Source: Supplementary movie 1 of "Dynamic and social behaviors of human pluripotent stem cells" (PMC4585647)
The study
The authors use non-invasive time-lapse imaging of human pluripotent stem cells, with manual and software tracking of single cells, to ask whether the way cells behave can be used to predict their survival and fate.

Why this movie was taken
It is one of a set comparing three seeding densities (150,000, 15,000 and 1,500 cells/cm2); this is the highest. Human embryonic stem cell colonies (H9 or H1; the line is not stated for this movie) were dissociated to single cells and plated on Matrigel in mTeSR1 medium with thiazovivin for 30 min, then changed to plain mTeSR1. The paper says cells in this experiment were labelled with CDy1, a fluorescent dye for pluripotent cells, but the frames are greyscale transmitted-light images with no evident fluorescence colour. Single panel, one field, filmed in a Nikon Biostation at 37 °C and 5% CO2, one frame every 10 min; medium was changed every 24 h. The printed clock, in minutes, ends at 4110 (about 68.5 h). No scale is given.

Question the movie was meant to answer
How do single human embryonic stem cells plated at high density behave over the following days, in shape, movement, division, survival and arrangement?

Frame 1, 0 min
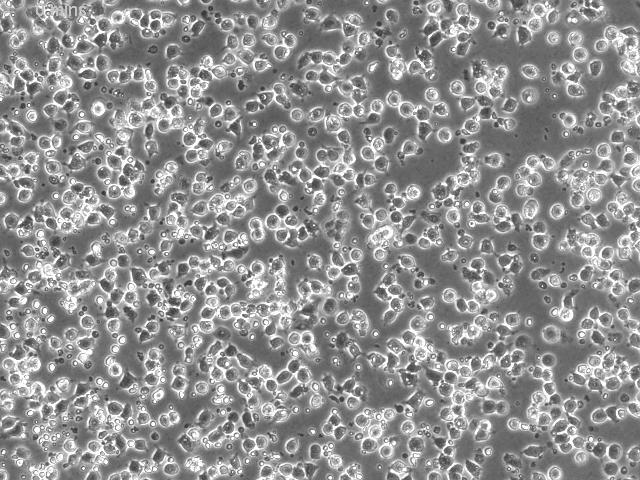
Human embryonic stem cells normally live as a tightly joined epithelial sheet, held together by E-cadherin and anchored through integrins to matrix. Dissociation strips those junctions, and in earlier work the separated cells responded with Rho/ROCK-driven actomyosin hypercontraction, blebbing and often death. Thiazovivin blocks ROCK and buys time to attach, but here it was present for only 30 minutes, so the cells must soon rely on their own grip on Matrigel and on neighbours. This movie asks whether crowding, which puts a neighbour within reach of almost every cell, lets them survive, reconnect and proliferate.

At the start the population is caught between suspension and adhesion. Many cells are still round, with the bright phase halo of a tall, barely spread body, while others have flattened into darker, angular or teardrop shapes, some with short pointed protrusions, showing that attachment has begun. Cells already touch in pairs, chains and small clumps separated by bare matrix; whether these contacts are true junctions or just chance settling cannot be told from one frame. Small bright spheres and dark granules lie among them, probably blebs, fragments and dead cells from the dissociation, so some loss has likely occurred already.

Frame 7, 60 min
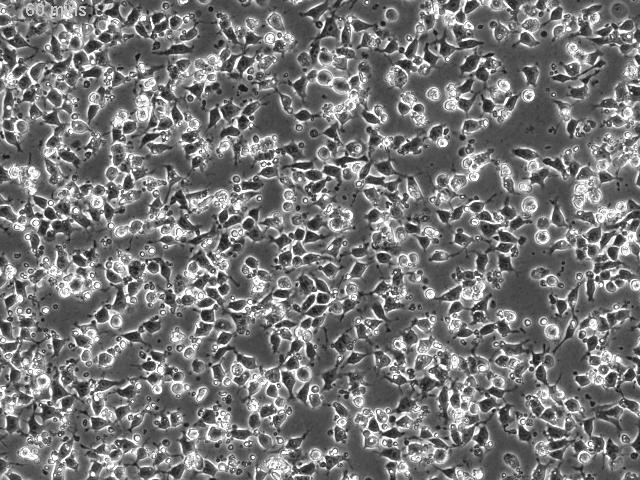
Most of the cells have now attached and are spreading, so the population has moved from settled spheres to an adherent, polarised one within an hour. Dark, flattened polygons and spindles replace many of the haloed round bodies. The shape change is already clear by 20 minutes, before the whole field abruptly darkens at 30 minutes, so it is not just altered contrast; cells then mainly lengthen and extend thin processes over bare matrix. Integrin binding to Matrigel probably drives Rac- and Arp2/3-dependent actin protrusion. The long, narrow tails would fit lingering ROCK inhibition, which weakens rear retraction, but ordinary exploratory spreading could also produce them. The movie does not show when the drug left: loose bodies stay in place throughout this hour, with no sign of a medium exchange.

Neighbours meet as they spread, forming branching chains and small patches with straighter shared borders, which suggests that cadherin contacts are starting to form. Spreading is uneven: some cells stay round, and bright, knobbly clusters persist among the flattened cells. These are probably blebbing or dying cells, or cells piled on others without access to matrix.

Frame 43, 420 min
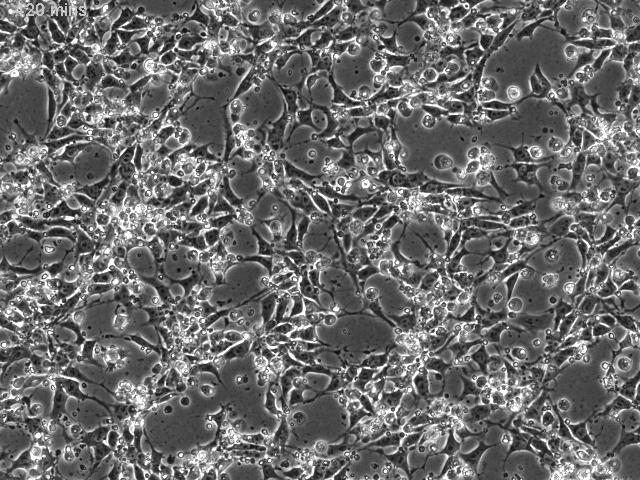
The cells have pulled themselves into a connected network of cords around cell-free openings. This happened in two phases. Until about 180 minutes they kept spreading, reaching across bare Matrigel and dispersing fairly evenly. From about 240 minutes neighbours drew together, and the gaps between them became smooth, rounded and larger. Spindle-shaped cells now line the openings with concave edges, and thin processes span some of them. Such arcs suggest a sheet under tension: probably actomyosin contractility, recovering after thiazovivin removal, pulls through new cadherin contacts against scattered integrin anchors. Tension is inferred here, and loss of cells from the gaps could also widen them.

Bright granular spheres have meanwhile gathered in clumps on the cords, while the openings hold only sparse debris. These are probably dying cells and blebs, so survival looks mixed even at this density, although some may be living cells piled up as the cords contract. Divisions cannot be identified with confidence in this crowding.

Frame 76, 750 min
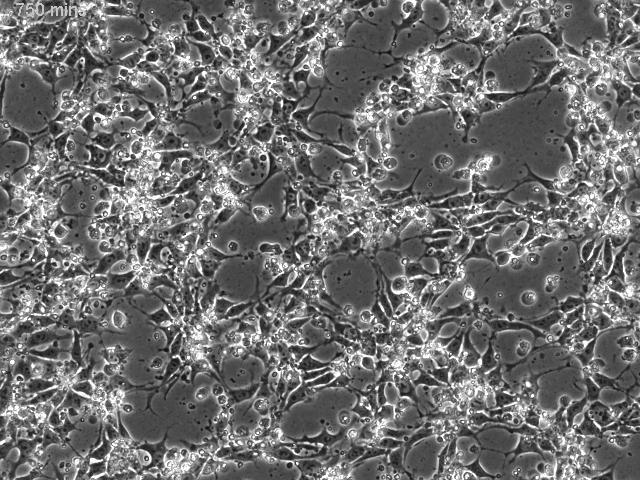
The network is coarsening rather than settling: cells keep drawing into thicker cords while thin bridges between openings give way, so neighbouring gaps merge. One group of small openings near the middle had already fused by 480 minutes, and the largest gap slowly became a single broad clearing. Other gaps narrowed or filled as cells moved in, so the cords are being remodelled in both directions. By 750 minutes spindle cells radiate from several dense clumps like spokes, which supports the earlier idea of contractile pull through cell contacts. Actomyosin outcompeting scattered matrix anchors is the probable mechanism, though active migration toward neighbours would look similar.

Bright, granular clumps have grown on the cords, probably mixing dying cells and blebs with living cells heaped together. A round cell in the large gap barely moved and never spread, as though attached but inactive or dead. Many dark, extended cells still persist between the clumps. No compact, smooth-edged colony has formed, and net growth cannot be judged.

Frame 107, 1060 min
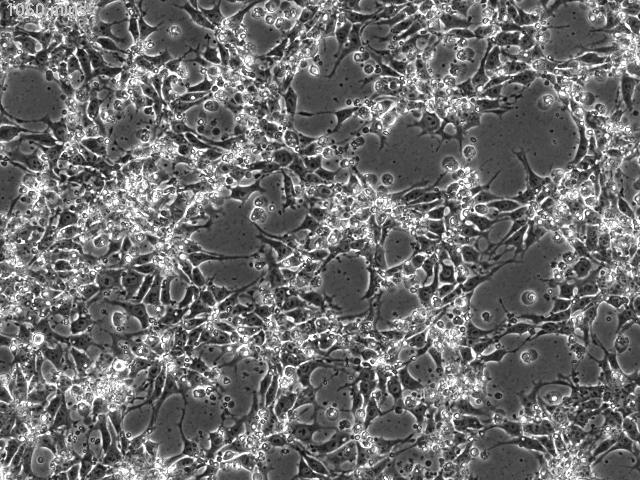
The cells are now closing some openings, so the steady coarsening described at 750 minutes no longer fits the whole field: clear ground falls from about 13% of the field at 930 minutes to 11% now. In the left half, an elongated clearing is cut across by bundles of extended cells, with a second strand below the lens-shaped body by about 900 minutes, and its upper part is then largely filled as neighbours crowd in. Cells there lie side by side as broader polygons with straight shared borders, the closest yet to an epithelial sheet. Cadherin adhesion and protrusion onto free Matrigel probably drive this together; division could contribute, but none can be followed confidently.

The largest gap narrows at its waist but is not bridged. Branched cells reach in from both its upper and lower borders, and from about 1010 minutes the space between them is occupied by round bodies lined up there, not by a continuous strand of spread cells. Other openings persist with smooth concave edges and thin strands, so tension probably still competes with spreading. A lens-shaped body stays put while neighbours remodel around it, suggesting it is inert. Granular clumps remain, so cell loss and sheet formation probably coexist.

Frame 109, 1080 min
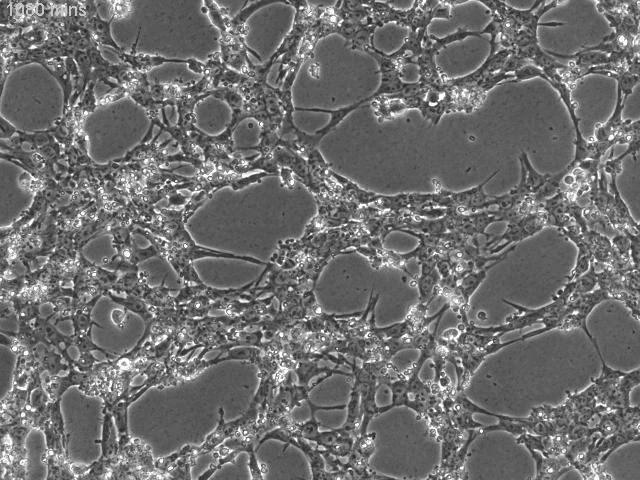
The cells abruptly pull together into broad, continuous bands, and loosely held material leaves the culture. By 1070 minutes most floating round bodies and bright debris have gone, too synchronously for ordinary clearance; a medium change is the likely cause, although none is marked. The round bodies lying across the largest gap are swept away, including the one that had sat still for hours, so they were at most weakly held. The lens-shaped body remains, so it is attached, whether alive or not.

Over the next 10 minutes, many thin processes withdraw, several strands crossing gaps disappear and neighbouring openings merge; clear ground grows from about 11% of the field at 1060 to 25% at 1080. Smooth, taut edges line the openings, and the bright outlines separating individual cells fade as cells flatten or press together, though altered optics after feeding may contribute. A surge in actomyosin tension through cadherin junctions is probable. Fresh growth factors or a pH shift could trigger it. It also strongly resembles washout of a ROCK inhibitor: the protocol says thiazovivin was removed after 30 minutes, but this is the first exchange visible in the movie, so residual drug cannot be excluded.

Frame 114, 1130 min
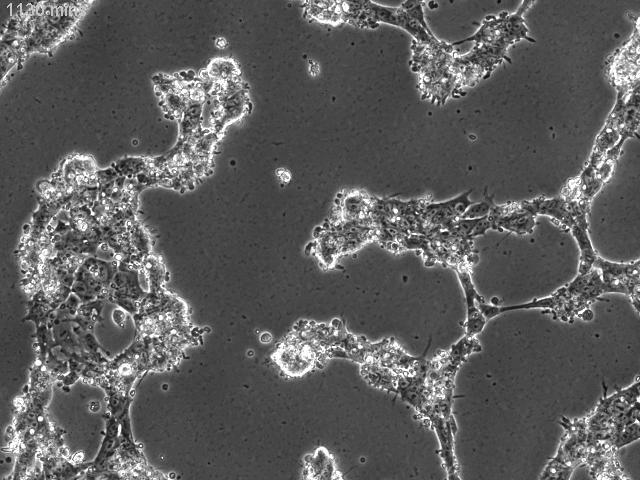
The cell network tears itself apart and retracts into separate islands within 50 minutes. Strands across openings give way first, gaps merge by 1100 minutes, and between 1110 and 1120 minutes the long cord joining the left and central masses snaps. Its free ends recoil into thick, bright, rounded clumps, and another thin link breaks by 1130 minutes. This recoil greatly strengthens the case for tension inferred earlier.

Cells mostly stay joined to each other while almost none remain on the cleared ground, so grip on the substrate seems to fail more readily than cohesion. Actomyosin pull through cadherin junctions has probably overcome integrin anchorage, much as a liquid film dewets; Matrigel peeling away with the cells would look similar. The lens-shaped body stays put as cells retract around it. The remaining cords are taut between anchored patches. The bright clumps may be piled living cells, dying cells or both, so survival cannot be judged here.

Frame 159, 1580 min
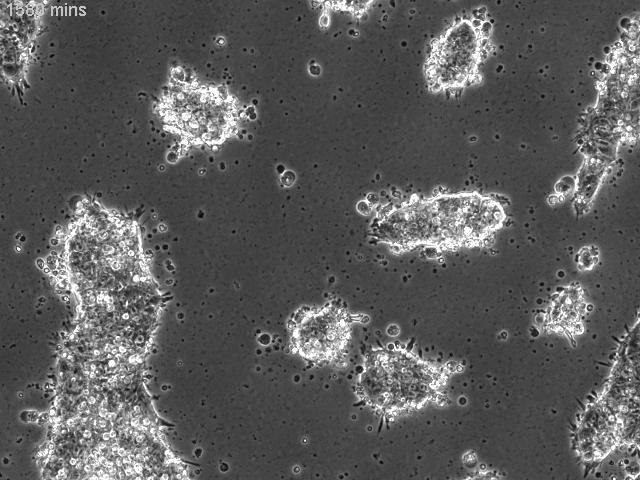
The cells finish tearing their network apart, then consolidate as separate compact colonies. Most remaining cords snap or withdraw by 1280 minutes, and the right-hand junction is reduced to a small isolated island by 1360, so tension is relieved quickly. The islands then hold their positions and slowly compact, several gaining bright, continuous margins. Cadherin adhesion and cortical actomyosin probably now round up each cohesive group, while short spikes around the edges, likely retraction fibres or small protrusions, suggest renewed grip on Matrigel.

In the large left-hand mass, the side of the window breaks open by 1280 minutes, leaving dark spikes where cells pulled back. The lens-shaped body can no longer be distinguished by 1360, probably covered or incorporated. The remaining neck then widens into a broad band; spreading, inflow from beyond the field and division could all contribute.

Round bodies and dark debris collect around the islands, suggesting that cells or blebs are being shed. The colonies' persistence suggests that many cells survive, but their packed interiors hide individual fates.

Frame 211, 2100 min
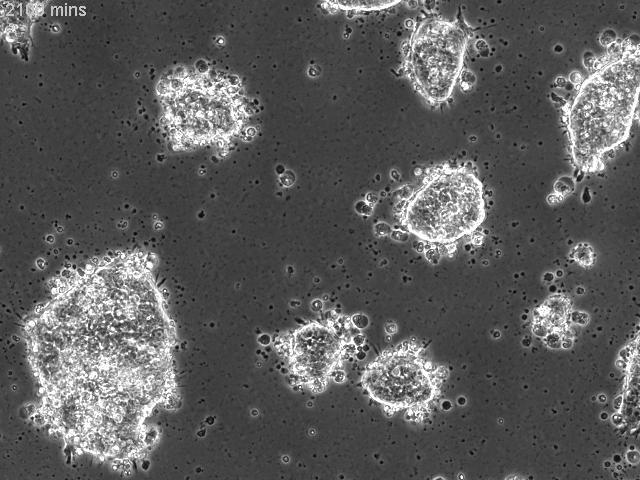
The colonies are relaxing from stretched remnants into rounder, self-contained islands, over hours rather than the minutes the tearing took. The elongated central colony shortens and broadens until it is nearly round by about 1930 minutes, then largely holds its shape. The large left-hand mass also shortens as it widens, and its lower end draws into view by 2100. Its earlier widening therefore probably owed much to cells being drawn in along its length, without requiring proliferation.

Cells probably rearrange under cadherin adhesion and a contractile actomyosin rim, behaving like a viscous droplet with surface tension; the smooth, bright margins of several colonies fit this. Anchorage persists locally, because corners and short spikes remain where edges retreat. Two neighbouring lower colonies come close but stay separate.

Round bodies accumulate around colony edges, probably shed dying cells or blebs, and the smallest islands stay ragged. Piling up and growth within the larger colonies cannot be separated.

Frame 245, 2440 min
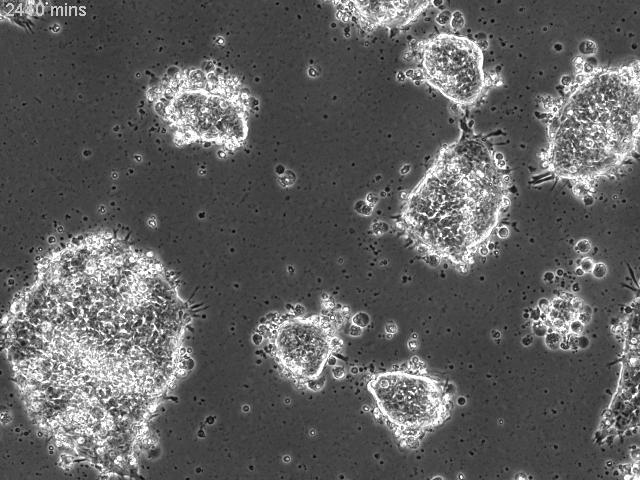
The larger colonies switch from rounding up to spreading: grip on Matrigel is starting to win over the contractile rim that had gathered them in. From about 2210 minutes the central colony puts out dark spikes toward its upper neighbour. By 2270 a thin sheet is stretched beneath a taut edge between two anchored corners, and by 2440 cells have filled in behind it, almost reaching that neighbour. Its smooth bright margin breaks up and cell outlines become clearer inside, as expected if the cells are flattening. The large left-hand mass also broadens and sprouts peripheral spikes. Integrin-anchored, Rac-driven protrusion is probable; division may add area, but flattening alone could explain much of it.

Smaller colonies mostly stay compact and bright-rimmed, and the upper one extends a pointed tip that retracts by 2330. The two smallest islands are increasingly masked by separate round bodies, probably dying cells, so whether a cohesive core survives inside them cannot be seen. Spreading, and perhaps survival, therefore seem to favour larger groups here, maybe through more neighbour contact or shared secreted signals.

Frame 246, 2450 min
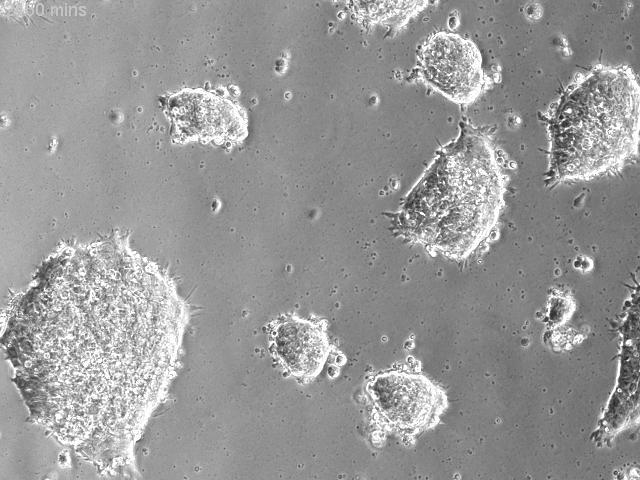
The colonies hold on through what is almost certainly the next medium change, while much of the material around them washes away. This comes about 23 hours after the similar clearance at 1070 minutes, matching the daily feeding. The upper left colony loses most of its collar of round bodies, exposing a compact, cohesive group. Those bodies were therefore loosely held, probably shed dying cells and blebs, while cadherin and integrin contacts retain the colony itself.

Several colonies also seem to contract slightly. The central colony's left margin becomes straighter between spiked corners, and the large left-hand mass leaves a pointed, spiky peak along its upper edge, as if actomyosin tension rises between surviving anchors. The changed illumination makes edges harder to compare, and flow could also have tugged on them. Unlike after the first feed, nothing has torn apart.

The larger of the two smallest islands shows a compact core once many of its round bodies lift off, so some of its cells were still cohering beneath them.

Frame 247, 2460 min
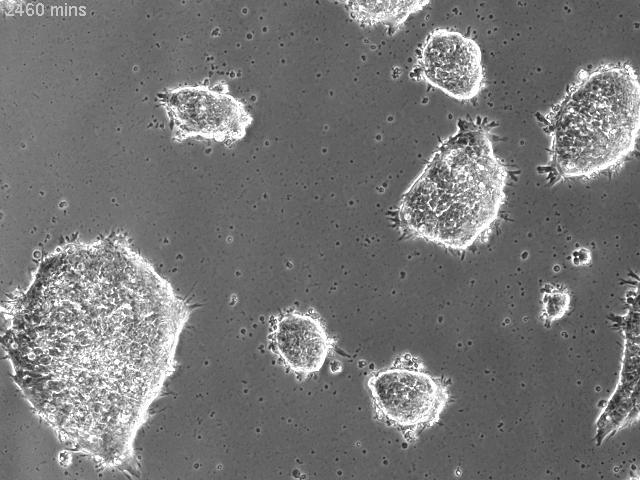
The colonies contract sharply within 10 minutes, turning the slight tightening suspected at 2450 into a clear response and undoing some of the earlier spreading. The central colony loses the thin tip that nearly bridged to its upper neighbour, its lower margin draws inward, and thick dark spikes fan out from its top and right edge. Similar spikes stand at the corners of the right-hand colony. These are probably retraction fibres, left where integrin anchors hold while the cell edge pulls back. Straighter, bright margins between them fit rising actomyosin tension, and this second tightening after a probable feed makes a feeding trigger more likely, although cooling, pH or flow could be responsible rather than fresh factors.

Unlike the stretched network at 1080–1130 minutes, each colony is compact and stays whole. Washing continues: round bodies leave several margins, and the small right-hand island loses its loose companion clump but keeps an attached, spiky core, suggesting that some cells in it survive.

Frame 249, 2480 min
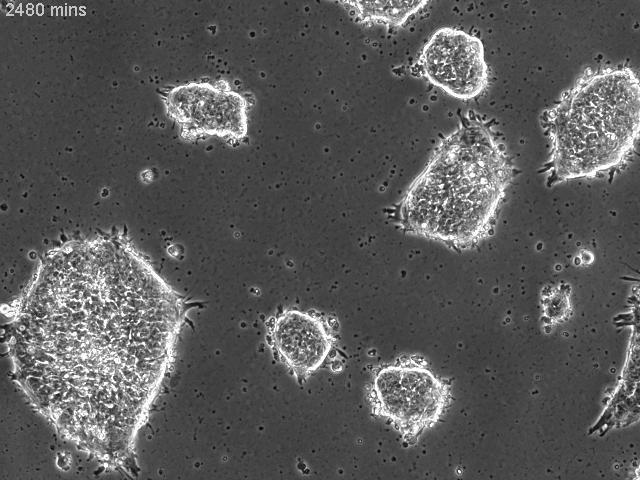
The contraction dies away over these 20 minutes, and one colony is already reaching out again. The central colony's lower margin draws in a little further until 2470 and then holds, and its lower left corner retreats slightly; the large left-hand colony pulls in slightly at its right corner, leaving thicker, darker spikes. The upper left colony's right side draws into a straight, bright edge. Probably a contractile actomyosin rim is shortening between integrin anchors that still hold. No colony tears, so anchorage and cell cohesion are absorbing this tension. At the same time the central colony's upper spikes lengthen toward its neighbour from 2470, regaining some of the lost reach, so local protrusion restarts while other margins are still tightening. Cell outlines look sharper inside the large colony, perhaps because cells are being squeezed together, but darker illumination also raises contrast.

A few round bodies appear on open Matrigel by 2470 and stay put, so they probably drifted in and settled after the disturbance. The smallest right-hand island loses its bright, compact look and becomes ragged among round bodies, which weakens my suggestion that its core is surviving.

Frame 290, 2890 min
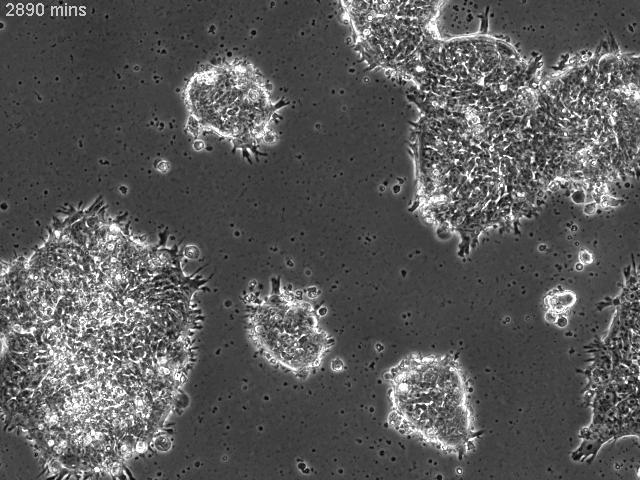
The colonies recover from the post-feed contraction, spread again and fuse. The central colony leads: by 2550 minutes it has a thin dark sheet reaching its upper neighbour, though this partly withdraws by 2680, leaving an arched edge and strands. Contact with the right-hand colony follows by about 2750. Then, within 70 minutes, the bright rims at both junctions vanish and cells run continuously across them; the topmost colony has joined too. Probably protrusions make first contact, cadherin junctions form, and the contractile rims dissolve where a free edge no longer exists. A taut, concave edge between anchored points shows that tension persists elsewhere.

The large left-hand colony also broadens behind a spiky margin. Flattening and division could both add area; bright round bodies over it may be mitotic or dying cells. The three smaller colonies enlarge too: their outlines, with spikes and attached bodies, grow by about 30–45%, against about a third for the part of the large colony in view, and their bright rims fade from about 2750. The size advantage in spreading I suggested earlier is therefore not evident in this interval. The smallest right-hand island shrinks to a few rounded bodies, and its viability is unclear.

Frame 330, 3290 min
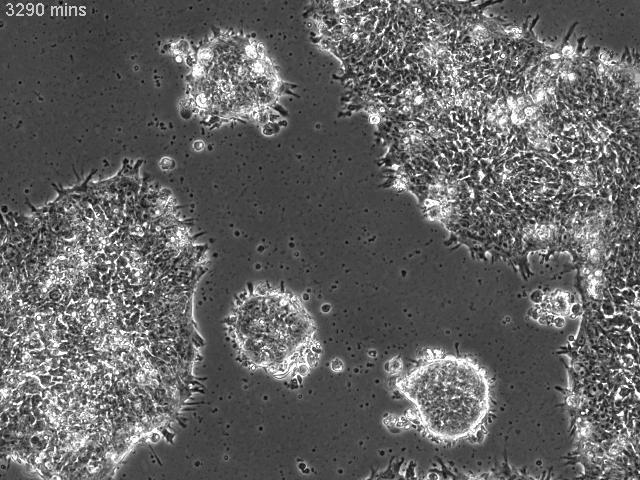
The large colonies keep spreading and merging into one continuous sheet. The right-hand group fills the concave notch with its uppermost part from about 2960 minutes, and its spiky lower margin advances until, between about 3160 and 3290, it joins the colony at the right edge. Probably integrin-anchored protrusion carries the margin forward and cadherin junctions close the seam, while contractile edges help fill concave corners. Proliferation may supply cells, but division cannot be counted. Bright round bodies gather inside the sheet near earlier seams, perhaps dying cells being extruded, mitotic cells, or cells piled up by crowding. The large left-hand colony mainly advances upward, while part of its right edge becomes a smooth arc between anchors.

The lower right colony instead rounds into a bright-rimmed disc, shedding bodies on one side. Its outline, attached bodies included, does not shrink, so a tightened contractile rim is reshaping it without clear loss of area. The upper left colony meanwhile enlarges behind a spiky margin, so small size alone does not decide which behaviour wins. The smallest right-hand island persists as an enlarged cluster of round bodies, with its viability still unclear.

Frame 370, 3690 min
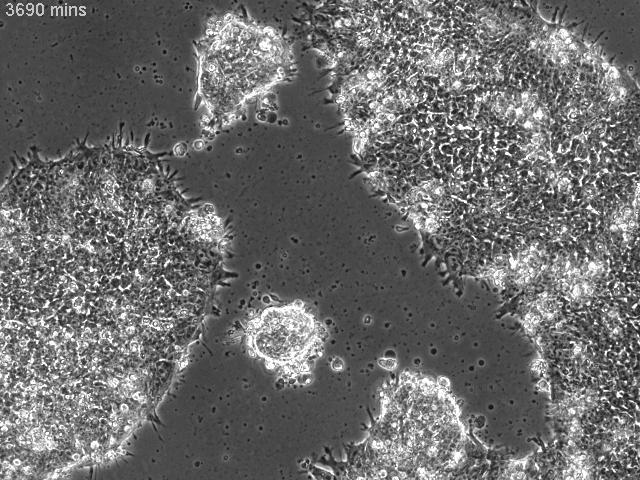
The growing sheet now absorbs its small neighbours, while the one that stays isolated keeps contracting. The right-hand sheet fills its notch and engulfs the smallest island between about 3360 and 3490 minutes. Bright round bodies remain heaped at that seam, so whether the island's cells joined alive is unclear.

The lower right disc stays bright-rimmed until the sheet advancing below reaches it at about 3560. By 3620 its rim has opened on the contact side and its body has shifted toward the sheet; by 3690 the two are continuous. New cadherin junctions probably dissolve the contractile rim locally, releasing the disc to merge, as in the earlier fusions. Its rounding was therefore not a fixed state.

The still-isolated lower colony shrinks and brightens amid round bodies, through compaction, cell loss or both. The upper colony rounds up, then stretches almost to the sheet, with a taut lower edge. The large left-hand colony advances on spiky margins. Cells inside both large groups look more tightly packed, consistent with proliferation, though crowding alone could do this.

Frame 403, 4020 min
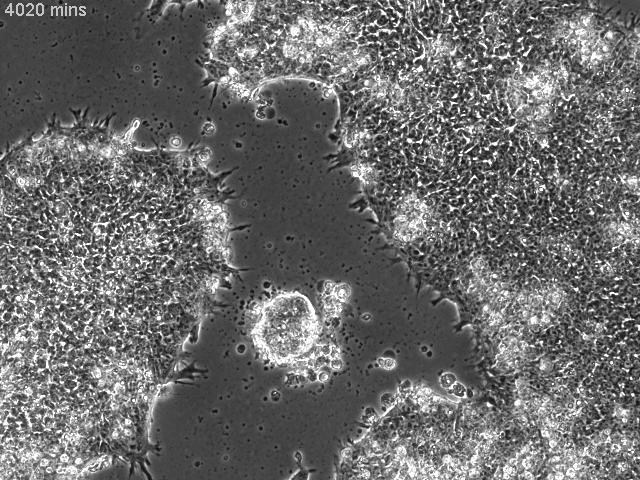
The sheet takes in two more neighbours, and the geometry suggests a tissue zipping closed rather than merely growing. The upper colony touches the right-hand sheet by about 3740–3800 minutes. Its body then draws up toward the sheet, and by 4020 its lower edge is one smooth arc running into the sheet margin. Probably new cadherin junctions link their actomyosin rims, letting the shared contractile edge pull across anchored corners. The cleft between the lower disc and the sheet likewise shortens steadily from its inner end, as protrusion and edge contraction fill it.

The large left-hand colony advances its lower flank, with taut arcs between spiky anchors. The isolated colony, still out of contact, becomes a smaller, rounder core, with shed bodies gathering in clumps on one side; their viability is unclear. Bright heaps persist within the sheet, so crowding or cell loss continues there.

No abrupt washout or colony-wide contraction interrupts this interval, so the closure proceeds without any visible feed.

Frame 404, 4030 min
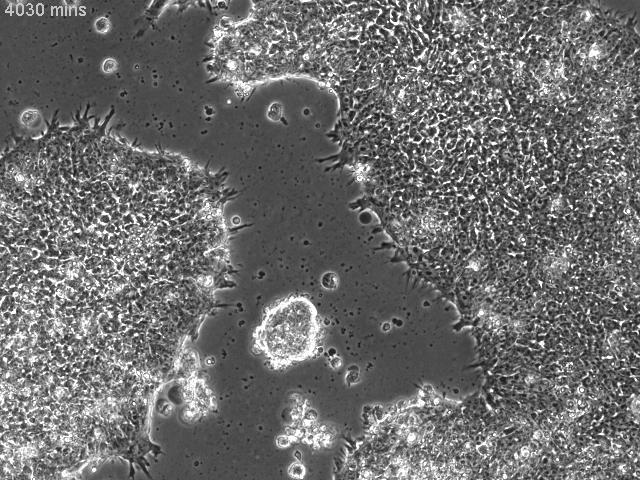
The sheets withstand what is almost certainly the third feed, about 26 hours after the second, while loose material lifts off them within 10 minutes.

Most of the bright heaps over the right-hand sheet vanish, exposing continuous, tightly packed cells beneath. Many of those heaps were therefore loosely held, probably dying cells extruded or shed onto the surface, rather than living cells piled up by crowding. Cadherin junctions and integrin anchorage keep the sheet itself intact.

The isolated colony loses its attached clumps but stays in place as a compact, bright-rimmed core, slightly less circular. Displaced clumps now lie below it and against the left-hand colony, so these are arrivals by flow, not migration.

Peripheral spikes largely hold their positions, and the upper arc flattens only slightly. No strong contraction is visible yet; after the earlier feeds it followed about 10 minutes later.

